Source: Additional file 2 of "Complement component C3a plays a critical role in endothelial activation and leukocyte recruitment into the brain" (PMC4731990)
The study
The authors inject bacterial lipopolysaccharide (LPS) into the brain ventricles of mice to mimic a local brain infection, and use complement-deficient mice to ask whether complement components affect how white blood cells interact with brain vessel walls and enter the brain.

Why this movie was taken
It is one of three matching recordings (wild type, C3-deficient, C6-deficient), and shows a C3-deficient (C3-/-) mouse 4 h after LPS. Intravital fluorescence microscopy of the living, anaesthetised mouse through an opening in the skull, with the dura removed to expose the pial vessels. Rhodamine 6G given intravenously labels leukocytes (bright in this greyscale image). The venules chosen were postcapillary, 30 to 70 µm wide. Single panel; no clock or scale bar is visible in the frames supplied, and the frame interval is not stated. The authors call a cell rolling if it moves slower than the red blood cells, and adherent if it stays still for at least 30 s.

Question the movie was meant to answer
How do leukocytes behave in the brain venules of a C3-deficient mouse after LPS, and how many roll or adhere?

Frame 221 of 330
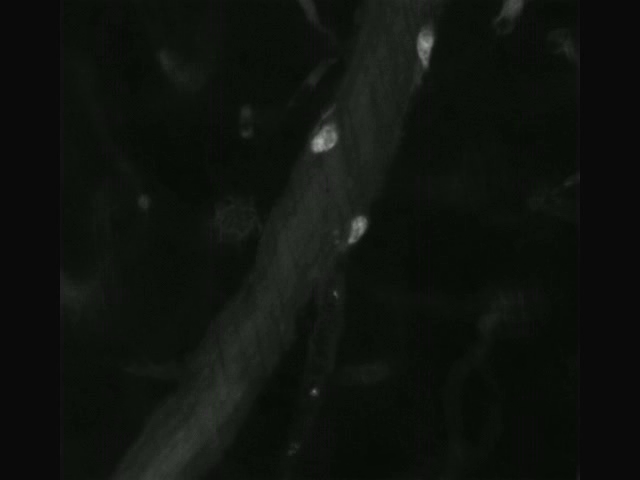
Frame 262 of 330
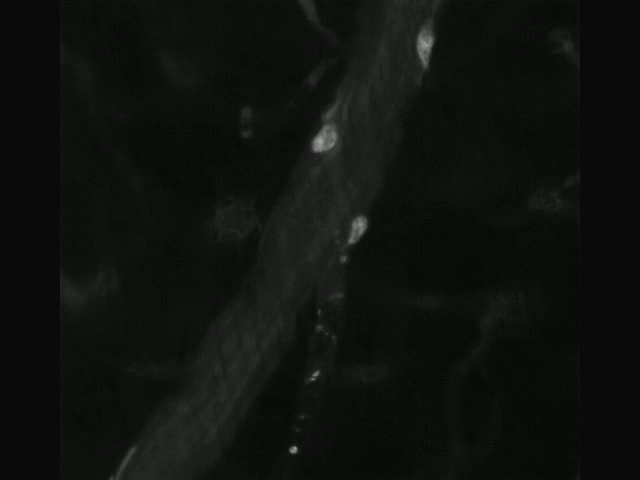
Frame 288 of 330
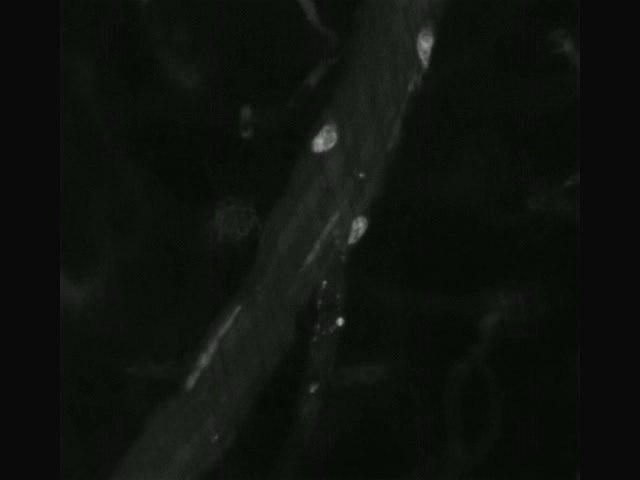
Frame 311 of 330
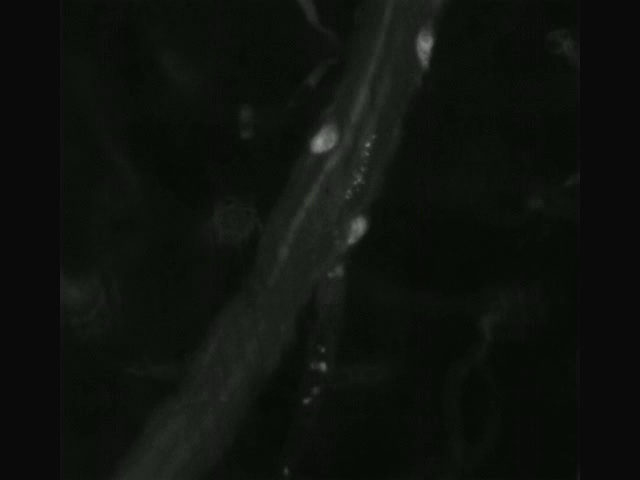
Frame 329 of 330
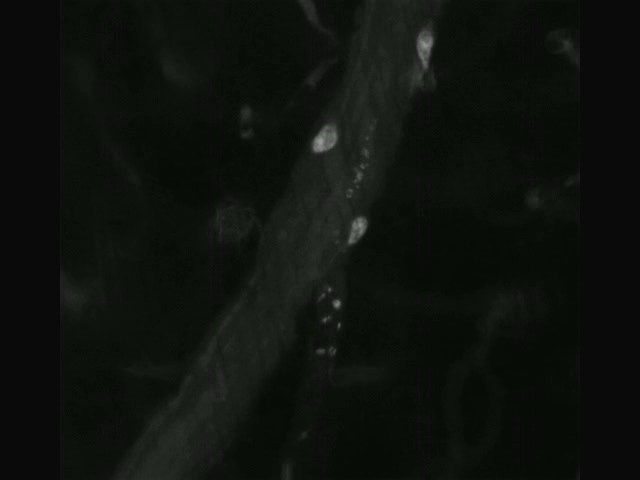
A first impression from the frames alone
A beaded line of small bodies assembles and stays anchored under flow. The frames show one body at 288, a few faint ones at 291, a spaced line at 300, a denser line at 310 to 319, and the same line with a ring-like upstream body at 329, while streaking cells pass. Stepwise filling of a flow-aligned line suggests platelets captured on a string such as von Willebrand factor; identity is inferred. Beads on a leukocyte-derived membrane strand, shed vesicles or endothelial structures coming into focus are alternatives. The notes report a similar but shifting line in the C6-deficient movie, so it cannot be credited to loss of C3.

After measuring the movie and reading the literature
Small bodies line up on an anchored thread
In one brain venule of one LPS-treated mouse lacking complement C3, a flow-aligned row of about ten small bright bodies appeared within a few images and stayed in place while blood streamed past, and two similar rows formed in the C6-deficient movie; platelets caught on a protein thread are the likeliest but untested explanation.

One row of small bright bodies forms in this C3-deficient movie; two more form in the C6-deficient movie and none was found in wild type. What the bodies are, and what they hang on, is untested: there is no platelet or VWF label, no blocking experiment and no saline movie.

The 330 frames contain about 101 distinct images. The site has no lasting spots from frame 163 through 287, then 2, 3, 3, 7, 11 and up to 14, with 10 at the end. The row follows the flow, which runs from bottom to top as shown by a rolling leukocyte at frames 1-20. It is 75-80 px long, with beads about 9 px apart and 3-4 px wide, roughly a fifth of a leukocyte. That suits platelets, although no scale is given.

It behaves like a thread held upstream: beads there move about 0.5 px per image, within leukocyte jitter, and the rest 1.4-1.8 px. Movement does not, however, increase steadily along the row. Focus is an unlikely cause: images of equal sharpness show no spots at 287 and 10-14 at 320-330. Yet a brief defocus coincides with the onset and explains the faint early beads, and later images are slightly softer overall.

The C6-deficient left vessel gives support and a warning. Four beads drift together with nearly constant spacing, and the row is then lost between one distinct image and the next. But its lowest beads moved as much as the rest, so a fixed end is measured in one of two rows tracked. Leukocytes hide part of the wild-type vessels, so that absence is weak. The rows cannot be credited to loss of C3.

The likeliest account, about 65%, is platelets on anchored von Willebrand factor. The nearest paper opened uses this very dye to score such strings in mouse mesenteric venules. Fibrin, DNA or a leukocyte strand remain possible. The trigger is open too: small spots rise late in two of three movies, so surgery or illumination competes with LPS.

The source paper never mentions platelets, VWF or strings and scores only leukocytes. C3 and its partners assemble on such strings in culture; if this is a VWF string, one animal shows that it can form without C3. What is new is only the setting, and it needs CD41, VWF and ADAMTS13 tests in saline and LPS mice.

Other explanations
Platelets on another thread such as fibrin or extracellular DNA (about 13%): not separable here.
Beads or vesicles on a leukocyte tether or membrane strand (about 12%): a leukocyte rolled over this place at frames 1-20, but the site was then empty of lasting spots for some 80 distinct images, and no parent leukocyte is seen attached. A tether too faint to see is not excluded.
Focus change revealing a fixed structure (about 4%): against it, counts differ at matched sharpness and were 0-1 at frames 77-90, when the leukocytes were much softer; drift late in the movie is under 1 px. For it, the onset coincides with a defocus at 293-300, and later images are on the whole somewhat softer (1.8-2.6) than those at 270-290 (2.5-2.9); one leukocyte's sharpness cannot tell the direction of a focal shift.
Strobed track of one moving object, or splicing (about 2%): the upstream beads keep their place over about 10 distinct images while streaks change.
Other (about 4%).
Trigger, separate from identity: LPS, surgery, or illumination of dye-loaded vessels. Small-spot counts per image, first to last tenth: C3-/- 7.8 to 22.5; C6-/- 19.0 falling to 8.2 then up to 21.2 and 18.5; WT 15.8 down to 6.7. The late rise is thus in 2 of 3 movies and the measure is contaminated early by compression.

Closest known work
Nearest: PMC4876317 (opened), platelet-decorated VWF strings in mouse mesenteric venules, rhodamine 6G, with platelets per string and lifetime. Same: dye, venule, string form, in vivo. Differs: FeCl3 injury, mesentery, VWD-2B knock-in and WT. What is left as new: unlabelled rows of this look in brain pial venules after LPS, in one C3-/- and one C6-/- movie.
PMC3612042 (opened): C3 and other alternative pathway parts assemble on anchored ULVWF strings of cultured HUVEC. Differs: static culture; the passages read do not test whether C3 is needed for strings.
PMC6053440 (opened): stressed erythrocytes adhere to VWF strings; kidney injury.
PMC6508891 (abstract only): C3 binds the VWF A3 domain in vitro.
PMC4928115 (abstract only): neutrophil tethers 2-30 um and slings; the rival.
No paper on strings in LPS-inflamed brain venules surfaced in ten searches of titles and abstracts; older non-open work was out of reach.

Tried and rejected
Fixed upstream end in the C6-/- left row: not found (1.68 px step at the lowest beads). Displacement growing steadily along the C3-/- string: not found; only the first 20 px is clearly quieter. WT bead-line search by a 5-image persistence map: leukocyte texture, fixed spots and a small slow-moving paired body only; the same map shows the lines in C3-/- and C6-/-. Global small-spot count as platelet load: contaminated by compression and leukocyte edges, a hint only. A cluster in the main movie at frames 47-67 looks beaded at 50 and 60 and compact at 57 and 67; seen, not measured. Bright spots in the side branch build up from about frame 143 but form shifting groups, not one lasting line. Not run: a chance rate for lines of 7 or more spots elsewhere in the vessel, a planted-row control in WT, a significance test of anchoring, flow direction in the C6-/- left vessel.

